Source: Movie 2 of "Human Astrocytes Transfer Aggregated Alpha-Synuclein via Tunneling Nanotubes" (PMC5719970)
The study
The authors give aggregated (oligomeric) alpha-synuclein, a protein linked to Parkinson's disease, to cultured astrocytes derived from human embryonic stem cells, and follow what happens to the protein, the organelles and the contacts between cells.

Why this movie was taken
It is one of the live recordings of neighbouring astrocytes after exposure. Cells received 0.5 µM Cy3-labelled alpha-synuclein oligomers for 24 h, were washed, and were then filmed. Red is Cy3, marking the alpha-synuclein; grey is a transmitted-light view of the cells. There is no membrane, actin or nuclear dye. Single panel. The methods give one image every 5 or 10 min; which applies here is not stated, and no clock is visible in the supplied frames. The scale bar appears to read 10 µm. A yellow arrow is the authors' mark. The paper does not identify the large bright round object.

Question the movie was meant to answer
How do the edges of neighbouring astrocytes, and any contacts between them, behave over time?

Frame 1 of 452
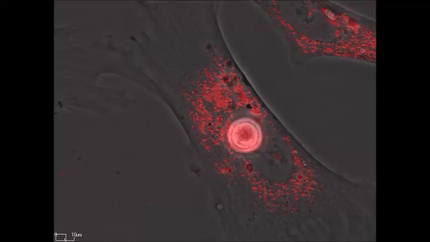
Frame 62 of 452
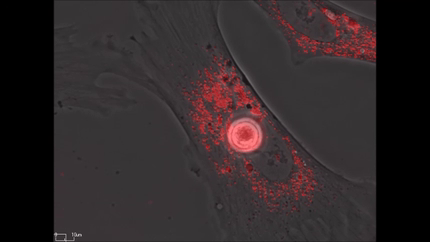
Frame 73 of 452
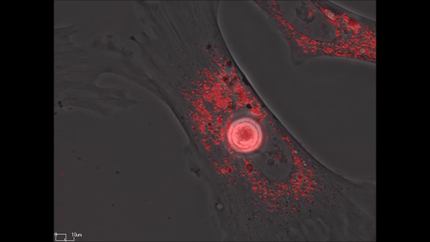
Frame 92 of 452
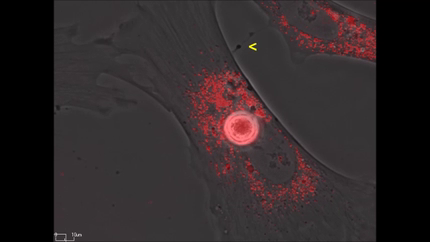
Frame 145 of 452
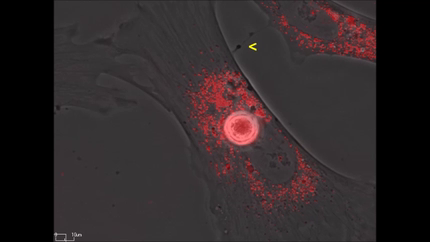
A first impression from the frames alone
The unidentified sphere moves in one general direction off the nucleus, about 13 µm in total, into the densest Cy3 cluster. Seen: at every real time point the sphere lies further from the nucleus and deeper among the perinuclear Cy3 puncta, progressively uncovering nucleolus-like bodies. It keeps its roughly 18 µm size. Inference: persistent movement into the organelle cluster fits an engulfed body hauled toward a microtubule-organising region, since phagosomes are known to move inward on microtubules. It would also fit a rounded cell carried or crawling on the surface. If engulfed, this astrocyte is handling a cell-sized load while also holding the labelled oligomers, which could compete for lysosomes. The paper does not identify it.

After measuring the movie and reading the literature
A round body shifts beside an astrocyte's nucleus
In one astrocyte a cell-sized, Cy3-bright round body moves about 13 µm off the nucleus in roughly 40 minutes, but nothing in the movie shows whether it is inside the cell or what moves it, and a partly similar body in a companion movie moves off its nucleus and is later back over it.

What could not be tested comes first: no z-stack, membrane, DNA, death or centrosome marker exists for this movie, so neither what the body is, nor whether it is inside the astrocyte, nor what moves it can be settled.

The movement itself is real, in one body in one of two Cy3-bearing cells. The file has five real images, 10 minutes apart by the times on Fig. 4B. A phase-ringed, Cy3-bright body 17-18 µm across moves 13.3 µm net at constant size. A speck on bare dish stays still, so the stage did not drift; the nucleus slides 2-3 µm the other way. Distance to the nucleolus grows at 4 of 4 steps, from 21 to 35 µm, and nucleolus-like bodies come into view.

'Into the densest Cy3 cluster' is only partly right. Cy3 close to the body rises, but its own glow may contribute; a little further out it barely changes; and the cluster's far edge contracts.

A haul toward a microtubule centre is not supported, though not excluded. In its favour, the four headings agree within 42 degrees. Against it stands one body in Movie 1, in 1 of about 6 Cy3-bearing cells. It moves from 11 to 23 px (about µm) off its nucleolus, past its Cy3 cluster to the outer edge, and after an apparent filming gap is at 16 to 13 px, then over the nucleus by eye. This counterexample has weaknesses: most of the return was not filmed or is read by eye, the late nucleolus track is unreliable, and that body looks mostly grey where it leaves the cluster, so it may not be the same kind of object. The speed, 0.33 µm per minute, is below the 2.3 reported for far smaller macrophage phagosomes, a weak comparison.

The likeliest account, about 55%, is a dead or rounded cell, swallowed or stuck, being shifted without a fixed destination. TUNEL-positive cells are under 3%, so corpses are present but few. A live cell lying on top remains possible.

The nearest paper opened, PMC10276914, already reports human astrocytes storing neuronal corpses and engulfing dead neighbours; PMC3312890 shows whole corpses drawn in and kept. The source text passages do not mention the body; Fig. 4B shows part of it unlabelled; Figs 3 and 3-1 do not show it. What is left as new is one short track, with no shown link to alpha-synuclein.

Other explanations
1. Engulfed body hauled by microtubule motors to the centrosome/trans-Golgi side, about 20%. For: 4 of 4 steps increase distance from the nucleolus, headings within 42 degrees; the paper places Cy3 with TGN46 beside the nucleus later. Against: Movie 1's body goes past its Cy3 cluster to the outer edge and is later back over the nucleus (n = 1); speed about 0.33 versus 2.3 µm/min for 3 µm macrophage phagosomes (a weak comparison). Decisive tests not run.
2. Live rounded cell or loose corpse on the upper surface, about 20%. For: strong phase rings, blurred wide Cy3 disc, overlap with the nucleus without an evident dent, outline becoming less circular. Against: Movie 1's body stays with its host for hours. Not excludable without z.
3. Stage drift, focus or flow, under 3%. Substrate speck fixed, constant diameter.
4. Nuclear movement alone, under 2%: gives only about 2-3 of 14.6 µm.

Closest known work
Nearest: PMC10276914 (opened): same group, human astrocytes store neuronal corpses and, in time-lapse, engulf dead astrocytes after tau loading. Same: human astrocytes, protein load, whole corpses. Differs: tau; no per-corpse track found in the passages read.
PMC3312890 (opened): mouse astrocytes drag corpses to the cell body and keep them undegraded in vacuoles. Differs: no alpha-synuclein; no body moving off the nucleus in the passages read.
PMC5719076 (opened): 3 µm macrophage phagosomes go persistently to the nucleus at 2.3 µm/min. Differs in cell, size, speed, direction.
PMC9809017, PMC8173980 (opened): clearance by astrocytes and microglia; no such track found.
PMC9674339: seen in search only, not opened.
Left as new: only a track of one unidentified cell-sized body around one astrocyte nucleus.

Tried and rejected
Threshold segmentation of the sphere failed on images 4-5; replaced by circle fits. Movie 1 ring tracking lost the body after image 16; reseeded, wrong at images 13-14, where positions were set by hand. Movie 1 nucleolus tracking was usable for images 6-19, not after (it excludes anything within 10 px of the ring, so it cannot report smaller distances). Puncta tracking across 10 min too weak for most landmarks (0.34-0.68), so co-movement with the organelles is untested. Cy3 brightness unreadable through saturation. Drift and nuclear motion rejected as full explanations. Nine literature searches gave no tracked match.

